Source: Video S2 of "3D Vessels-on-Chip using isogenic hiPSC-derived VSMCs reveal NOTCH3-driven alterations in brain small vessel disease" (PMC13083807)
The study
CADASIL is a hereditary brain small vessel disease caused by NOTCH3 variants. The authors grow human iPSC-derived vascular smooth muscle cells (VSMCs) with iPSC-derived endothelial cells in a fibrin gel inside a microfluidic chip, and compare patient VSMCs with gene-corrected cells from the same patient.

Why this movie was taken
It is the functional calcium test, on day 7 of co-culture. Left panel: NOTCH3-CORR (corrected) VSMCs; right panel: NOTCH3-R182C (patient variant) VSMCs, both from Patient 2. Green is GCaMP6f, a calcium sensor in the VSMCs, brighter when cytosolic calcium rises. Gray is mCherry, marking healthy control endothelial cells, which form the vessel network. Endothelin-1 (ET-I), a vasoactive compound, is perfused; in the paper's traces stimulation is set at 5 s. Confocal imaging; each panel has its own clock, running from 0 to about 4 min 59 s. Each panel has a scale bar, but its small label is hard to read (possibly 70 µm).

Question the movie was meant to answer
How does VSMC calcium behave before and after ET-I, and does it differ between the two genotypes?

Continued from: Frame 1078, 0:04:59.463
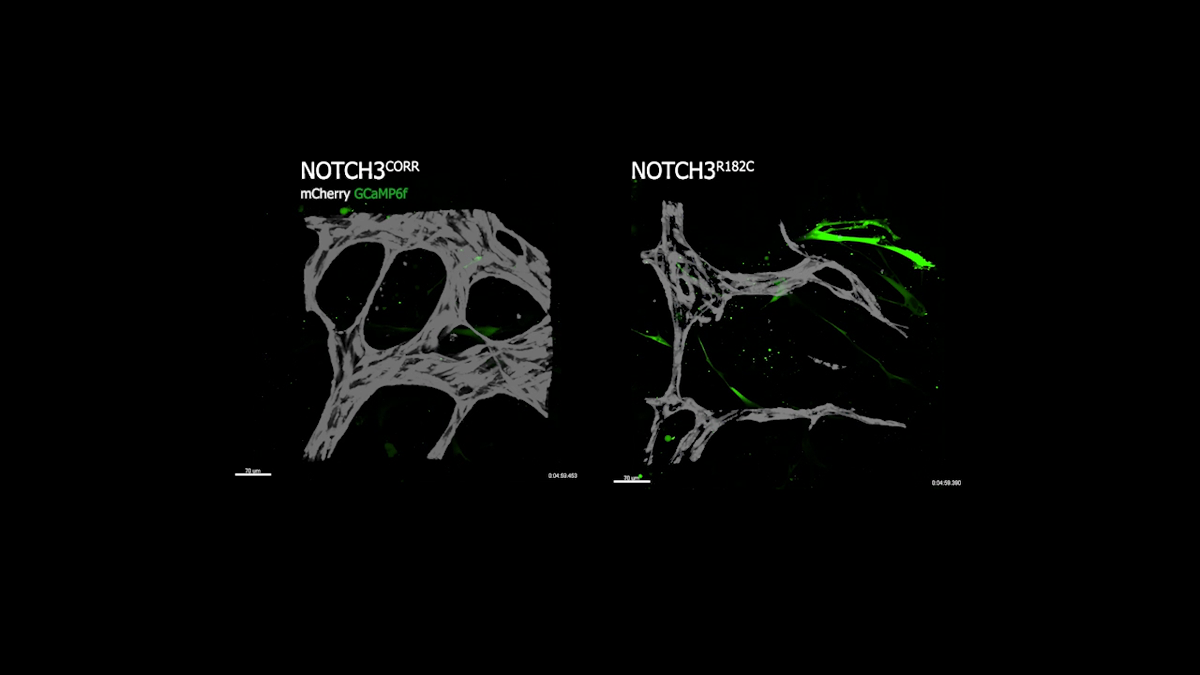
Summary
VSMCs convert endothelin-1 into calcium: ETA receptors normally drive IP3-mediated store release, entry sustains it, and pumps clear it. Several R182C VSMCs already carry a steady GCaMP6f signal before stimulation, while corrected cells are nearly dark. R182C cells begin rising at about 9–10 s; the cell astride the vessel climbs steeply by 11 s and the spindle-shaped cell beyond the vessel loop by 13 s. The first corrected responses come at about 10.5–11 s, most at 12–16 s. Within single R182C cells the rise travels: it crosses the spindle-shaped cell in about 5 s, fills the long cell over about 10 s, and creeps along a slender strand for about 45 s. Recovery is individual. The R182C cell astride the vessel falls from about 19 s, fires again at 43–48 s and declines from about 60 s. Late R182C cells activate between 58 and 113 s. Corrected cells also join at 37–47 s, and three sites then fire briefly: the junction (185 and 291 s), the middle mesh opening (154, 223 and about 299 s) and a process outside the network (189 and 258 s). The mCherry vessels appear as a fixed image, so vessel constriction cannot be assessed.

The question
Partly answered. Both genotypes raise VSMC calcium severalfold after endothelin-1: compare 0 s with 16 s. R182C cells start brighter and respond 1–5 s earlier. After about 2 min the fields differ in pattern: corrected cells give repeated transients lasting about 15–25 s, whereas R182C cells show no clear new transient and drift down slowly. Recovery is not clearly poorer in R182C: the spindle-shaped body and the cell astride the vessel end near their starting level, while the slender cell near the lower vessel and the corrected gel-spanning cell both end more than twofold above theirs. The movie cannot establish a genotype effect: there is one field per genotype, few corrected cells, unnormalised sensor expression, unknown peptide arrival, a saturated R182C cell and no vehicle control. In cultured peripheral VSMCs from CADASIL patients, angiotensin II gave acute but unsustained calcium rises compared with controls (PMC6962020), which differs from the long R182C rises here; cell origin and agonist differ too.

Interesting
1. Corrected VSMCs keep firing late, with gaps of about 70 s at two sites and 105 s at the junction, while R182C cells do not. Store refilling with lingering IP3, or spontaneous oscillation, could explain this. I am confident of the events, unsure of the cause and of any link to genotype. Test with long recordings, vehicle perfusion, an ETA blocker, and SERCA or IP3-receptor inhibition across many chips.

2. Calcium spreads along R182C cells at very different speeds: seconds in the spindle-shaped cell, about 45 s along the slender strand. Regenerative IP3-receptor release, as in endothelin-1 waves seen in rat VSMCs (PMC3567057), could give the fast spread; slow entry or two abutting cells could give the slow one. I am confident of the timing, with low confidence in the mechanism. Test by removing extracellular calcium, blocking IP3 receptors and labelling cell borders.

3. One R182C VSMC draws in its blunt tip by roughly 10–14 µm from about 12 s onward, continuing after its calcium falls. It probably contracts, perhaps maintained by calcium sensitisation; simple retraction is the alternative. I am confident of the movement, with moderate confidence that it is contraction. Test with myosin or ROCK inhibitors, fibrin traction and live vessel imaging. The sparser R182C network is not evidence of a general effect: the paper reports no significant network difference between genotypes in co-cultures with corrected endothelium.

